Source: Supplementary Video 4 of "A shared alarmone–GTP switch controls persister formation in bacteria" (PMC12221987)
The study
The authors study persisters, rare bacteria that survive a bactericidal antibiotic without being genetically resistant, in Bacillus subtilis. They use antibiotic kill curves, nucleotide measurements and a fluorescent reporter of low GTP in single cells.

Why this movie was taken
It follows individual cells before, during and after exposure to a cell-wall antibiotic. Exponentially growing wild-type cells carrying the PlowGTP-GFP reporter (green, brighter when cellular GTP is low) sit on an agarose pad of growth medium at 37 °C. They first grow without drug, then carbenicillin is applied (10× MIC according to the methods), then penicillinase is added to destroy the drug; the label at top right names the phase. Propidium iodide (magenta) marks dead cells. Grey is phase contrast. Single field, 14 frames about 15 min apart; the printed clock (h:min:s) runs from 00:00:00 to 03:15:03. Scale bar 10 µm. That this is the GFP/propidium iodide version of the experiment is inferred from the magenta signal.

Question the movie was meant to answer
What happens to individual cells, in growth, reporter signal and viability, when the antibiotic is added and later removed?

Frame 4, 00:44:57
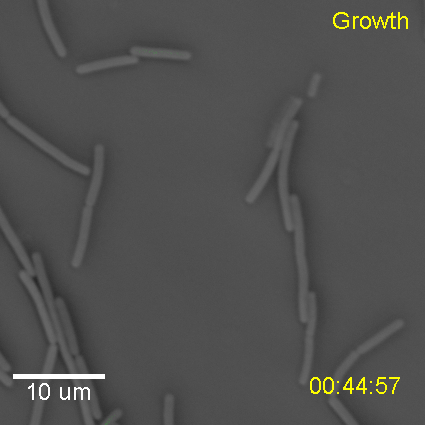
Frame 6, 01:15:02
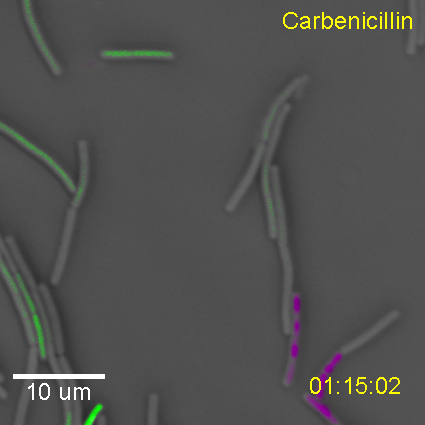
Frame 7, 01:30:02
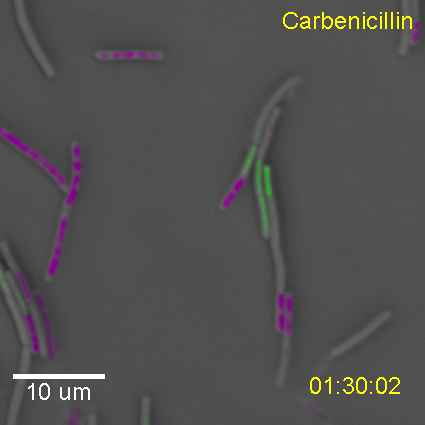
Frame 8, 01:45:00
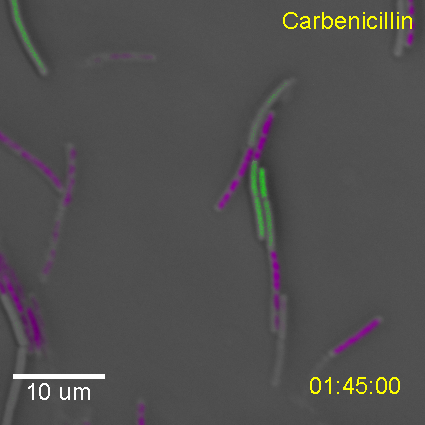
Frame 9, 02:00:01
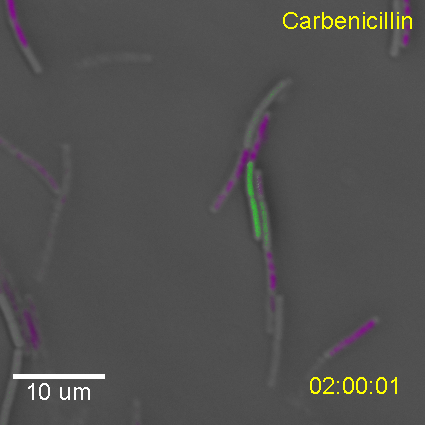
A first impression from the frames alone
Survivors come from a growing, reporter-dark lineage and brighten gradually only around or during drug exposure. Seen: their probable parent rod elongates and shows no reporter at 00:44:57, is faint at 01:15, and brightens stepwise to a maximum at 02:15. The two cells detectably reporting before drug both die. Inference: here survival did not come from a pre-existing low-GTP cell but from one that entered that state around or after drug arrival, which suggests induced rather than only spontaneous persistence. The reporter lags GTP because GFP must be made and mature, so the switch could slightly predate the drug. One lineage only.

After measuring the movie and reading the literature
Surviving cells light up after antibiotic arrives
In the one surviving lineage of this field, a normally growing rod with no visible low-GTP signal before the antibiotic lit up only after it was added, which is what the source paper made this movie to show.

When a cell-wall antibiotic hits growing Bacillus subtilis, are the survivors already dormant, or do they switch after the drug arrives? The tests that would settle cause (a mock addition, unclipped GFP, many lineages) cannot be run on these movies. What the pixels show is one lineage, and it agrees with the first reader.

The rod that gives rise to the survivors can be followed from the first frame. Before drug it lengthened from 6.2 to 11.9 um, about 1.25-fold per 15 minutes, like the rods beside it. Its reporter stays at zero in frames 3 to 5, then climbs from 7 to 74 display units between 01:15 and 02:15. The same measure detects two other rods at 00:44:57, and both of those die. 'Zero' only means below the display cutoff: growing cells carry a basal signal in the paper's calibration.

Several measurements cut against a simple story that low GTP means survival. Of nine rod sections that became clearly bright and could be followed, one regrew and eight died at least in part. A neighbour brighter than the survivors at 01:45 died. Growth had slowed by the frame in which the reporter first appeared, so this movie does not show the reporter leading arrest, and the pair was lengthening again at 02:15 while brightest. The parent's upper half stayed nearly dark and died, but that is one rod.

The best explanation is still drug-induced entry into the low-GTP state. A field-wide rise follows carbenicillin, while drug-free wild-type cells in Video 2 show an isolated bright cell. The paper's batch assays supply the mechanism: wall antibiotics but not ciprofloxacin or kanamycin raise the reporter, and with bacitracin the induced low-GTP cells and induced survival depend on SasA. That this operated in these particular cells, and saved them, is inference. A hidden spontaneous persister remains possible, since the paper's spontaneous entries begin with a gradual rise in growing cells.

None of this is new. The movie is titled 'Antibiotic-induced persistence in single cells', the text says a few reporter-bright cells survived and resumed growth, and Extended Data Fig. 9b prints this field and lineage, dark before treatment and bright afterwards, with a second reporter in 9c. In E. coli, ampicillin persisters with a growing history are documented.

The loss of green at penicillinase addition should not be read as GTP recovery: it falls 28-fold while the cells grow 1.24-fold, at a solution change.

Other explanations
1. Pre-existing low-GTP cell hidden under the display cutoff (about 8%). For: a basal signal exists but is not displayed, and in the paper spontaneous entry starts with a gradual rise in still-growing cells. Against: zero in three frames while two other cells were detected, and neighbour-like growth.
2. Switch slightly before drug, delayed by GFP synthesis and maturation (about 7%). For: two other cells were faintly green at 00:44:57. Against: the survivor section was still at zero at 01:00 and the field-wide rise follows the carbenicillin label.
3. Response to liquid addition (about 4%). For: no mock addition in the movies, figures or text I looked at; untreated samples in Supplementary Fig. 18 are 'before treatment'. Against: two non-wall antibiotics do not raise the reporter, and bacitracin induction is lost in sasA mutants.
4. Focus or display artefact (about 1%) for the rise. For: one rod flickers 9456, 1608, 18651. Against: monotonic rise over five frames. It remains the likely account of the 28-fold fall at solution change.
Separate from these: survival by chance, or by another cause, with the reporter only marking wall stress. Not excluded, and favoured by the 8 of 9 bright deaths.

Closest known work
PMC12221987 (opened; source): same field, same conclusion. Left over: this lineage's numbers only.
PMC11722536 (opened in passages; preprint): same statement and Supplementary Video 4.
PMC12074638 (opened in passages): E. coli, most ampicillin persisters from exponential-phase samples were growing before drug, some by responsive growth arrest, with pre-exposure division rates like non-survivors'. Same growing origin; different species, no GTP reporter.
PMC6853874 (opened in passages): B. subtilis, sasA expression level predicts survival after ciprofloxacin. Same synthetase; pre-existing variation rather than induction.
PMC12864937: title and opening only, not opened; ampicillin survival of uropathogenic E. coli independent of single-cell growth rate.

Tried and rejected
Reporter in the parent before drug: none above cutoff, while two other cells are found. Slower pre-drug growth in the parent: none. Brightness alone as a survival marker: fails, 8 of 9 bright sections die. Reporter rise preceding arrest, as in the paper's spontaneous entry: not shown here, growth slows by the frame where the signal first appears. Fall in green after penicillinase as GTP recovery: rejected, 28-fold loss with 1.24-fold growth at a solution change. The automatic cell-area ratio is unreliable in frame 12, where background shifts. A search for closer Gram-positive single-cell cases found none. Could not be run: mock addition, raw unclipped GFP, more lineages.

